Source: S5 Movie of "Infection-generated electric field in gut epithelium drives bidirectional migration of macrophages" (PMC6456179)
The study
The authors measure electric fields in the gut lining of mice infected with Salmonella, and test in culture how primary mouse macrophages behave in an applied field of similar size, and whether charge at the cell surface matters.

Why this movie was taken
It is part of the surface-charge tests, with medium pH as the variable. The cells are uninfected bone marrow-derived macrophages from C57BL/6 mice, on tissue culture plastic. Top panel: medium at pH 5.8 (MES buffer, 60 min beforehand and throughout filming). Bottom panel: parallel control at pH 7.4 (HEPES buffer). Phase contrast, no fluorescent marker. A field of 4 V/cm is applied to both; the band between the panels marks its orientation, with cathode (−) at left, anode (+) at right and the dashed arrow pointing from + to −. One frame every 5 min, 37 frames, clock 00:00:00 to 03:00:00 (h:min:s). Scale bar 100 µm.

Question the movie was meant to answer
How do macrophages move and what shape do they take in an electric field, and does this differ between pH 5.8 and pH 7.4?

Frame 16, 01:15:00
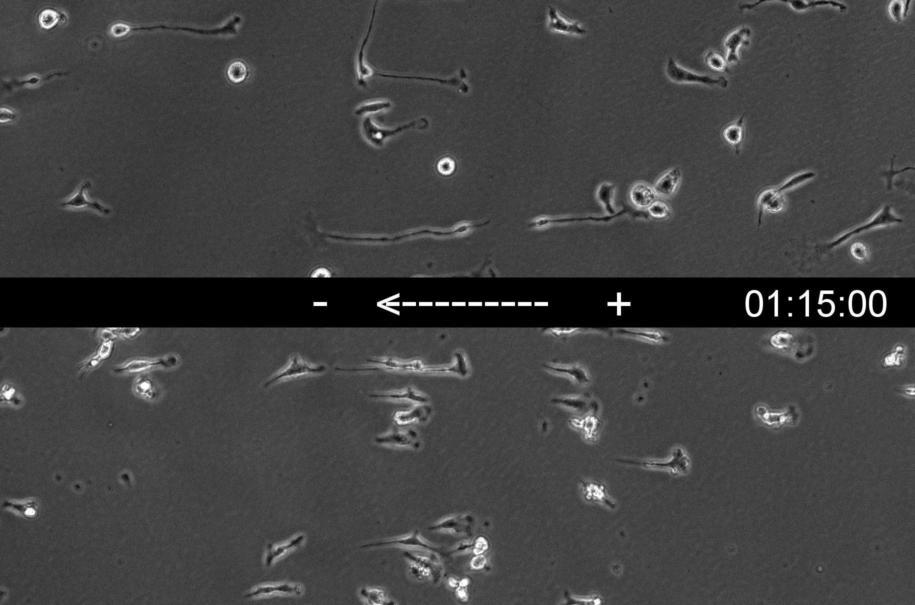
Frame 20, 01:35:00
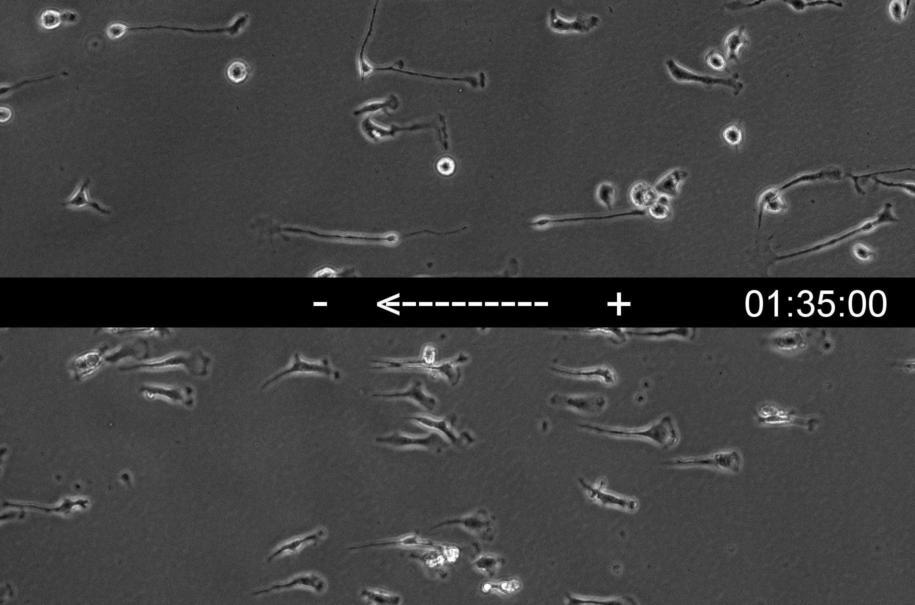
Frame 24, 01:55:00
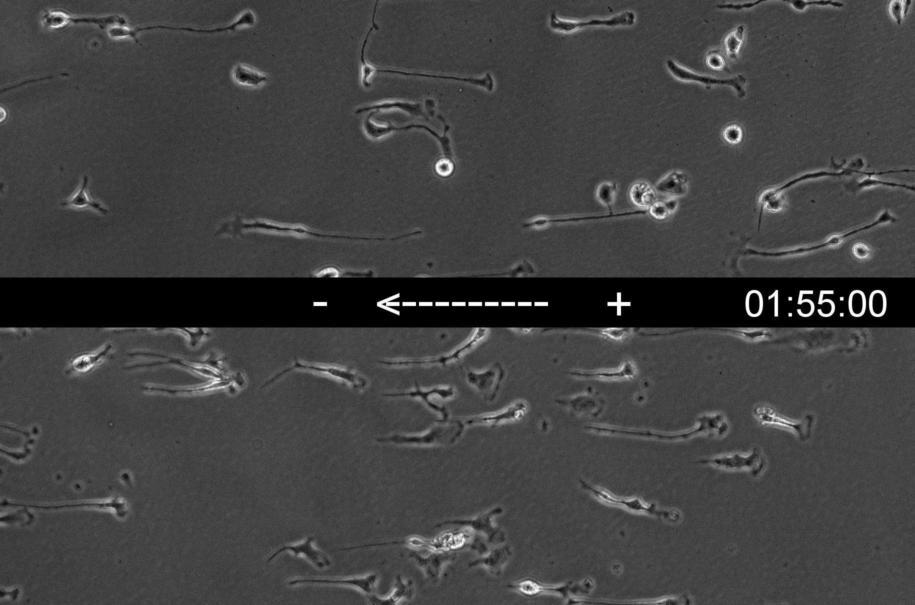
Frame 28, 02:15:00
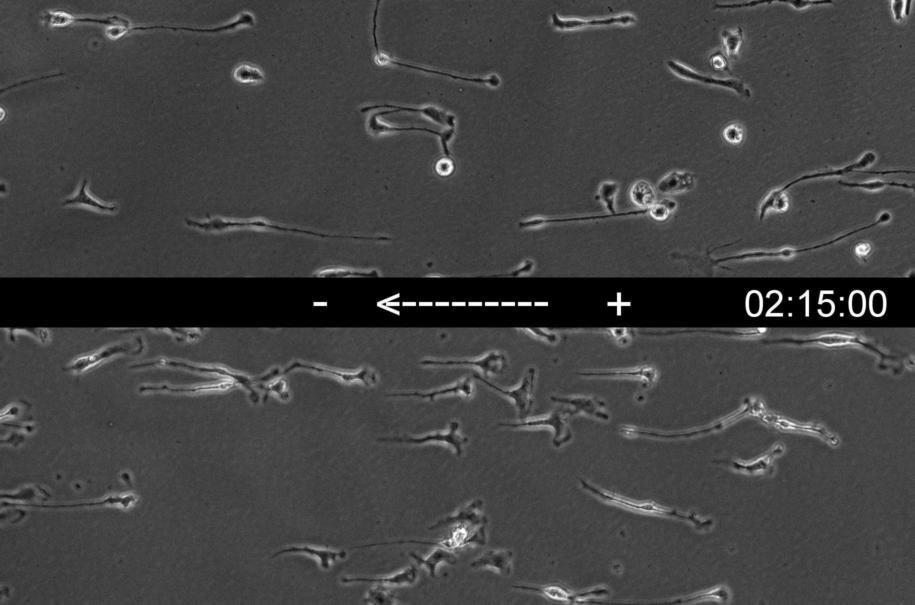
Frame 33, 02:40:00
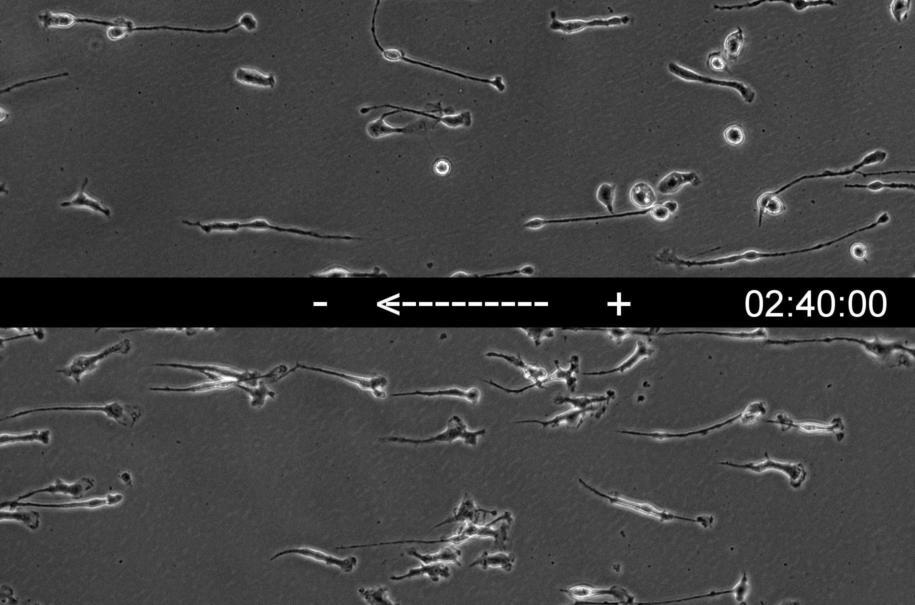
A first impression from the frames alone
Acid separates alignment along the field axis from the choice of which end leads. Seen: long processes come to lie roughly along the field, yet neighbouring cells extend opposite ways, and bodies slide toward both poles. At pH 7.4 the axis and an anode-side front appear together. Inference: axis and polarity may be read by different mechanisms, with only polarity strongly sensitive to acid. Ordinary elongation, or orientation of the cells before the field, cannot be excluded without a no-field acid dish.

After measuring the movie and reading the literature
Acid-treated macrophages line up but lead from either end
In one acid dish, the macrophages that responded to an electric field stretched out along it nearly as well as in neutral medium, but 5 of 17 built their front toward the wrong pole; this does not show that axis and direction are sensed separately.

What could not be tested comes first: there is no field-free acid dish, field reversal, alternating field or second acid dish, so neither acid as cause nor any mechanism is settled.

The observation itself holds. At pH 5.8 the panel starts with no net axis (index 0.00) and reaches 0.38 [0.29, 0.46], against 0.46 [0.39, 0.53] at pH 7.4. Mask-based order agrees, rising from 0.30 to 0.89 with a dip at frame 28. Drift is negligible. Of 17 responders with one main side, 12 lead toward the anode and 5 toward the cathode; one grows at both ends and about 7 cells hardly respond. At pH 7.4 about 20 of 20 lead toward the anode. Front choice is therefore more mixed in acid (p about 0.015, hand-counted, one field), but not erased: 12 of 17 is still an anode majority, though indistinguishable from chance.

The bodies behave unequally. Eight of 10 anode-led cells send out a process while the body stays; two follow. Three of three measured cathode-led bodies glide 65 to 210 µm, while one edge cell stalls. That small sample runs opposite to the authors' mainly anodal migration plot.

Axis and side need not be read separately. All 6 responders that began round or unaligned first grew on one side, so axis and side appeared together at five-minute resolution. A mix of right-way and wrong-way cells must show high axial order and low net polarity. I favour this simpler reading at about 50%. Against it, 3 of 18 cells become two-ended, cell 8 changes side, and the authors score 47% with no preferred side. A serious rival is starting shape: in 6 of 7 readable cells growth came from the side already extended at frame 1, although the field may already have acted.

The other movies do not give a clean contrast. Whole-panel order is weak after neuraminidase (0.12) and absent with infection (-0.17). Yet 7 of 9 elongated neuraminidase cells are axial, so that panel may only have fewer responders, and Fig 2E shows infected cells migrating both ways along the axis. I therefore make no claim that acid is special.

S11 Fig already plots two-way axial migration at pH 5.8, with 39% anode, 47% no preference and 14% cathode. The passages read do not treat shape axis apart from front choice. Fibroblasts that orient across a field while migrating along it led others to propose at least two pathways. What is left as new is modest: the measured shape axis in acid, and the anchored anode-side bodies, in one field.

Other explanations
1) Sign follows each cell's earlier asymmetry, the field stabilising processes lying along its axis (about 22%). For: 6 of 7 readable cells grew from the side already extended at frame 1. Against: 5 of those 6 are anode-side, so the field may already have acted; cells 2 and 8 do not fit. Hand-read, not blind.
2) Separate axis and polarity mechanisms, polarity more acid-sensitive (about 15%). For: axis near control (0.38 v 0.46), sign mixed; 3 of 18 two-ended cells. Against: no axis-first cell among 6; anode side still the majority.
3) Two cell types or adhesion states (about 8%). For: cathode-led 5, 10, 13 and the edge cells have thin wispy fronts, unlike bright anchored anode-led cells. Against: few cells, no marker.
4) Ordinary elongation, flow or plastic texture (about 5%). For: no field-free acid dish; the S3 and S4 controls are already partly aligned at their first frames (0.33, 0.20). Against: here the index starts at 0.00 and builds; without a field, neutral control PMs move in all directions (Fig 2E), though that is movement in another preparation. Flow is not excluded.

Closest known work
Nearest: PMC6456179 (source, passages and S11 opened): same experiment; plots two-way axial migration at pH 5.8, and the same for infected cells (Fig 2E).
PMC3608730 (passages opened): 3T3 fibroblasts orient across the field while migrating to the cathode; authors suggest at least two independent pathways. Same idea of axis versus direction; other cell, perpendicular axis, no pH.
PMC3739739 (passages opened): lung cancer cells; names directional migration and electro-alignment as two responses, perpendicular alignment; no pH.
PMC6112078 (passages opened): charge-neutral bipolar pulses give random-direction Dictyostelium migration; different cell and cue.
PMC3397927 (abstract only): cell types go cathodal, anodal or perpendicular.
Refs 80, 81 of the source (low pH, epithelial cells) not opened.
Left as new: measured shape-axis order at pH 5.8, and anchored anode-side bodies, in one field of about 18 responders.

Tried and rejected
Drift: rejected. 'Polarity is lost': rejected as worded, anode side is still 12 of 17, though not distinguishable from chance here. 'Bodies slide toward both poles': seen but uneven, 8 of 10 anode-side bodies stay. My first draft's claim that acid differs from infection and neuraminidase in keeping the axis: withdrawn, since 7 of 9 elongated neuraminidase cells are axial and infected cells migrate along the axis both ways in Fig 2E. Stricter masks fragmented the dense S4 control. The ΔinvA bootstrap of change failed. Literature searches 21, 23, 36 found no closer open paper on pH.

